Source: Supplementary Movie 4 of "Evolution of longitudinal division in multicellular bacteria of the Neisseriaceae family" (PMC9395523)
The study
The authors compare rod-shaped, coccoid and multicellular Neisseriaceae, using genomics, electron microscopy, fluorescent labelling of new cell wall and live imaging, to ask how cell shape, division mode and multicellularity evolved.

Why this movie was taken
It is one of four growth time-lapses, each of a different species. This one shows Conchiformibius steedae (strain DSM 2580, no genetic change), a bacterium of the mammalian mouth that forms stable multicellular filaments; its individual cells can be up to 7 µm long. Exponential-phase cells were loaded into a microfluidic plate and fed flowing BSTSY medium at 37°C. Single panel, with no fluorescent marker; the microscope used a 60x phase-contrast oil objective. The printed clock runs from 00:00 to 05:00 over 101 frames; its units are not stated but are most likely hours:minutes, so about 3 min per frame. A scale bar is drawn at top right; its length is not given in the text available.

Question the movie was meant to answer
How do the cells and filaments of C. steedae grow and divide over time?

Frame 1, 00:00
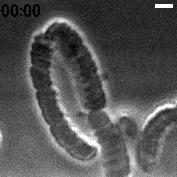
Conchiformibius steedae lives as a filament of many cells joined side by side, each a narrow, flattened rod lying across the filament, so the filament's width roughly equals one cell's length. Work on this species and its relatives shows that the cells divide longitudinally: the septum forms along the cell's long axis, and the daughters stay attached by their long sides instead of separating. Each cell therefore thickens along the filament, splits and thickens again, so that growth throughout the chain lengthens it. With fresh medium flowing at 37°C, the movie tests whether elongation is spread along the filament, where new septa appear, and whether chains bend or break.

At the start, the filament is already multicellular and folded into a hairpin, with faint cross-bands and a scalloped edge in phase contrast that fit a stack of transverse cells. Some bands may be unfinished septa, which this contrast cannot separate from completed cell boundaries. One arm has a rounded free end, probably capped by a terminal cell. A notch at the bend and a sharp indentation in the other arm suggest weaker junctions, or separate filaments touching. Other filaments crowd alongside. The exponential-phase cells are presumably growing, but one frame cannot show it.

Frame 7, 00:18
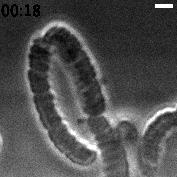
The filaments hold together and gain very little length in these 18 minutes: about 2% in the part of the free-ended arm nearest its tip, and under 1% from the bend to the deep indentation in the other arm. Most of the movement is a joint shift of the hairpin and its neighbours, so it is drift rather than growth. If all the cells were thickening steadily, the whole chain should lengthen by the same fraction, however thin each cell is, so the small gain points to slow growth at the start, possibly a lag after loading into the plate.

The relief along the chain does not yet change in a lasting way. The clefts between blocks of cells in the free-ended arm, and the pale cross-lines in the other arm, vary slightly from frame to frame but are no deeper overall than at the start, so I would not infer septa completing. The blocks between deep clefts may be groups of recent sister cells, made before the recording began.

The deep indentation in the second arm has neither opened into a gap nor closed, so no break is visible there.

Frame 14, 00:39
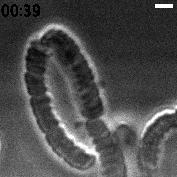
The filaments stay intact and the free-ended arm now shows a small, uneven gain in length. The stretch from its mid-arm cleft to the free end is about 5% longer than at the start, half of that in the last 21 minutes. The first block near the bend keeps its length, and the other arm has gained only about 1% from bend to deep indentation. The shared drift still hides this by eye. The cells toward the free end are therefore probably thickening first, or fastest, while the rest of the chain grows slowly, perhaps still recovering from loading; some straightening of the curved tip may add to the gain.

Relief also begins to develop. In the free-ended arm, the cell just beyond the mid-arm cleft becomes outlined as a narrow transverse band, increasingly distinct from about 00:33, and the mid-arm cleft itself deepens. Cross-lines along the other arm are slightly clearer. These cells may be finishing septa begun earlier, or constricting at existing junctions; both could proceed with little elongation. The narrow band is still faint, so this is not yet a counted division. The deep indentation persists without separating.

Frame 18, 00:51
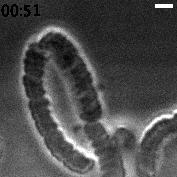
The filaments remain intact and keep lengthening slowly near the free end. The block at that end gains about another 1% in these twelve minutes, too little to see between two frames, but the stretch from the mid-arm cleft to the tip is now roughly 6% longer than at the start. The other arm has gained only about 1% in the same time. Growth is therefore under way but slow and uneven, perhaps because cells are recovering from loading, though the movie cannot show the cause.

The narrow band beyond the mid-arm cleft, which I took as growing relief, has largely blended back into its neighbours, and the cross-lines nearer the bend have softened. A completed septum should not disappear, so its visibility here probably depends partly on focus, and it is not yet evidence of division. The mid-arm cleft, in contrast, keeps its depth.

In the other arm, a pale cross-line midway toward the deep indentation is clearer at 00:48 and 00:51, making it a candidate junction or maturing septum to follow. At the indentation, the cell block on the bend side has a rounded edge, but the two sides still touch and do not separate.

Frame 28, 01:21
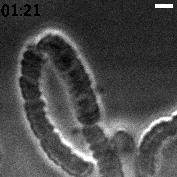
The cells toward the free end are now clearly adding length while the rest of the chain grows slowly. The block between the free end and a notch roughly midway to the mid-arm cleft lengthens by about 6% in these 30 minutes. The stretch between that notch and the mid-arm cleft gains about 2%, as does the other arm from bend to deep indentation, within a percent. The free-ended arm bows slightly outward, as a chain lengthening between contacts at both ends could do, though flexing is also possible.

At the notch the outer edge indents more distinctly from about 01:06 and stays so through 01:21, opposite a step in the inner edge. The flanking cells are probably rounding at an existing junction, or dividing there with inward wall growth from the side. Because the notch persists, focus alone is a weaker explanation, although no continuous septum is resolved.

The pale cross-line midway along the other arm shows no further gain, so it remains only a candidate. At the deep indentation the two blocks still touch, and the free-ended arm's blocks also stay attached, consistent with cells that constrict without separating.

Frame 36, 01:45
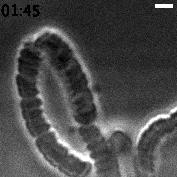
The cells in the free-ended arm are marking off as separate blocks while staying attached. At the notch between the mid-arm cleft and the free end, a pale line now spans the filament, emerging by about 01:33 and persisting, and the cells beside it have rounded shoulders. Its contrast has roughly doubled since 01:21, although the image as a whole has not become sharper, so this is a change at the junction. It favours a septum completing, or sister cells rounding up along a finished one; phase contrast cannot tell which. Either fits longitudinal division, with the new boundary running along the cells' long axis and across the filament.

Just beyond the mid-arm cleft, the narrow band I had put down largely to focus is outlined again and is now more distinct than at any earlier time, so its boundary is probably real, with visibility that varies.

Elongation continues alongside: the block at the free end gains another 3–4%, its neighbour about 2%, and the other arm about 1% from bend to deep indentation. The indentation is still joined, so constriction has not become chain breakage.

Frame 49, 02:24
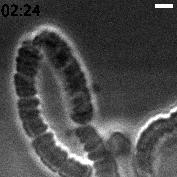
The cells are rounding up against their neighbours at existing junctions while the chains continue to lengthen slowly. In the free-ended arm, the pale line I followed at the notch now crosses the whole filament, broader and cleaner, and the cells on both sides have squared, rounded shoulders. That change has held since about 02:06, so it probably reflects a finished septum whose two daughter faces are now curving apart, with the blocks still aligned and attached.

The deep indentation in the other arm has changed too. A pale band now spans it, and the cell block below has a rounded, end-like outline. This could be a junction loosening, or two filament tips that were only touching. The blocks have not moved apart, so I would not call it a break. Further along, at the far end of that facing block, a pale cleft marks off the next cells of the chain.

The other arm gains almost 2% from bend to indentation and the free-ended arm a similar fraction between its clefts. Its end block grows faster, about 4–5% by 02:15, and is by then a fifth or more longer than at the start; its tip is now reaching the edge of the view.

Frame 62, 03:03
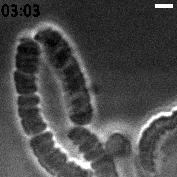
The filaments are loosening at particular junctions while the cells within each block stay attached. The clearest change is at the bend, where the end cell of the free-ended arm has gained a rounded shoulder and a pale cleft now separates it from the tapered tip of the other arm, a state that has held since about 02:42. The hairpin may therefore be held by a weak junction, or it may be two chains touching rather than one continuous filament.

At the deep indentation, the facing block has become more dome-ended and turned slightly toward the hairpin's interior, widening the pale gap. This favours separation or abutting tips over an intact flat junction, though contact may persist out of focus.

In the free-ended arm, a cleft between the bend and the mid-arm cleft has sharpened, probably as older sister faces curve apart. Each arm has lengthened by at most a few percent, so reshaping still outpaces detectable growth.

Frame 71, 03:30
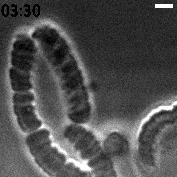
The cells are mainly sharpening and parting along boundaries inside the chains, while length creeps up by about 1%. In the free-ended arm, the narrow cell just beyond the mid-arm cleft now shows a fairly continuous pale boundary on its far side, matched by an indentation in the edge. This supports a real junction there, probably a septum already finished or nearly so, whose sister faces are starting to curve apart. The next junction toward the free end is ahead of it: its pale line has broadened into a narrow gap between two rounded blocks that remain in line.

In the other arm, the cells nearest the deep indentation, and those in the block facing it, show more regular transverse lines from about 03:06 onward. They fit a stack of flattened cells, but focus could reveal older boundaries, so I count no new divisions.

The pale gaps at the bend and the deep indentation persist with the blocks still close together, so neither progresses to obvious separation. Spacing between clefts in the free-ended arm barely changes, and the other arm gains about 1% from bend to indentation. Partitioning alongside slow elongation remains the pattern.

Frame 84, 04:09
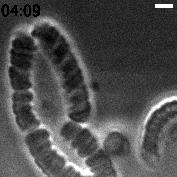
The cells continue to part along their long sides while remaining in chains, now most clearly in the block facing the deep indentation. There the end cells are marked off by a cleft that emerges by about 03:48 and deepens through 04:09, with opposing notches and rounded shoulders, leaving the end group displaced toward the hairpin's interior. Sister faces are probably curving apart at a septum already in place, since this block shows transverse lines by 03:30. At the far end of the same block, the pale line has become a full-width gap, and the chain kinks there, so this block is now bounded by open junctions on both sides.

In the opposite arm the gap between the last two blocks in view stays wide and clean. At the deep indentation the rounded end of the arm and the facing block no longer meet squarely: a bright wedge opens on the outer side while they still touch on the inner side. The arm itself lengthens by almost 2% from bend to indentation, so slow growth continues there; the clefts of the free-ended arm keep their spacing.

The neighbouring curved filament moves away from the hairpin instead of drifting with it. It is probably flexing or being pushed by growth or flow; this cannot be read as elongation.

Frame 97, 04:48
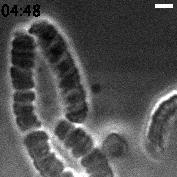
The cells keep parting at junctions already in place, and the chains now pivot on those loosened junctions. In the block facing the deep indentation, the cleft behind the end group changes from opposing notches to a continuous pale line by about 04:30 and stays so through 04:48. The end group has squared off but moves with its block, so it is still attached. This supports a complete septum whose sister faces are curving apart. In the free-ended arm, the narrow cell beyond the mid-arm cleft is cleanly outlined on both sides, as expected for a real boundary, and the gap nearer the free end has become the deepest in either arm.

The two arms draw gradually together, narrowing the space between them by just under a tenth. They are probably swinging at weak contacts under flow or pressure from neighbours. Growth goes on beneath this movement: measured along its own curve, so that straightening cannot explain it, the other arm gains about 2% from bend to indentation, and the free-ended arm gains about as much between its clefts. The curved neighbour continues to move away, and no block is released.

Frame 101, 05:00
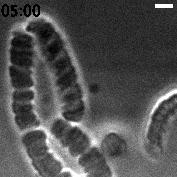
The cells end the recording still partitioned but joined, with no new division or break in these last 12 minutes. Length changes by 1% or less, too little to judge over so short a time. The two arms swing further together, narrowing the space between them by about another tenth, and the tapered tip at the bend slides a little over the end cell of the free-ended arm. Pivoting at a weak contact explains this better than growth.

In the block facing the deep indentation, the end group keeps its opposing notches and stays attached, but the pale line between them weakens from about 04:54, back to its strength at 04:09. I therefore gave that line too much weight as support for a complete septum; the lasting notches still favour a real junction. In the free-ended arm, the narrow cell remains outlined on both sides and the gap nearer the free end stays open across the whole filament.

Overall, transverse junctions matured and loosened while the chains lengthened slowly but continuously. This fits longitudinal division with daughters retained, but the contrast cannot show septum synthesis, and the slow growth may reflect stress in the plate.

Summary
*Conchiformibius steedae* is built as a chain of flattened cells lying across the filament. From other work, its cells divide longitudinally and the daughters stay attached in a multicellular filament (PMC10102025, PMC10715097). Here two things run together. First, the chains lengthen slowly but continuously: over 5 hours the other arm gains about 13% from bend to deep indentation, and the free-ended arm about 11% between its first cleft and the notch nearer the free end. Its end block is faster, a fifth or more in the first 2 h 15 min, before the tip leaves the view, while the block nearest the bend hardly grows. Second, junctions mature. The boundary at the notch goes from barely visible to a continuous line by 01:33–01:45 and a full-width gap by about 03:30; the narrow cell beyond the mid-arm cleft is outlined on both sides by the same time. The contacts at the bend and deep indentation loosen from about 02:00–03:00 and later act as hinges, and by 04:09 another gap opens at the far end of the block facing the indentation. No block is released.

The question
Partly. The cells remain stacked side by side, and boundaries across the filament become clearer while sisters stay joined, as longitudinal division with retained daughters predicts. The frames at 00:00, 02:24 and 05:00 show this best. Elongation is not confined to a growing tip, since segments within both arms lengthen, but it is uneven and fastest near the free end; straightening or tilt of that end could add to its gain. In the study's fluorescent wall-labelling movie of this species, bands of new wall lie along the whole filament, which fits growth throughout the chain. No single cell can be followed through a complete division, because phase contrast does not separate a new septum from an older junction rounding up.

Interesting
First, growth rates differ along one chain: the end block would double in about 7–8 hours, most other segments in about a day. Cells near the bend may be older, stressed or mechanically confined. Confidence is moderate for the difference and low for the cause; wall labelling during live imaging, in three dimensions, would test it.

Second, deep clefts bound blocks that contain fainter cross-lines (03:30, 05:00), and chains pivot at the deepest ones. Cleft depth may record junction age, with the oldest becoming hinges or break points; in the companion movie of *Simonsiella muelleri*, chains do break and their pieces slide side by side. Confidence is moderate for the pattern and low for the age link; lineage tracking with a membrane dye, continued until chains break, would test it.

Third, these chains lengthen far less than those in the companion movies of *Alysiella filiformis* and *S. muelleri*, which at least double in about 5 hours, yet their boundaries sharpen strongly. Cells may be finishing septa while growth is slow, or merely rounding up, and media differ between species. Confidence is low; labelling septa and wall synthesis, and comparing with batch culture, would separate these.

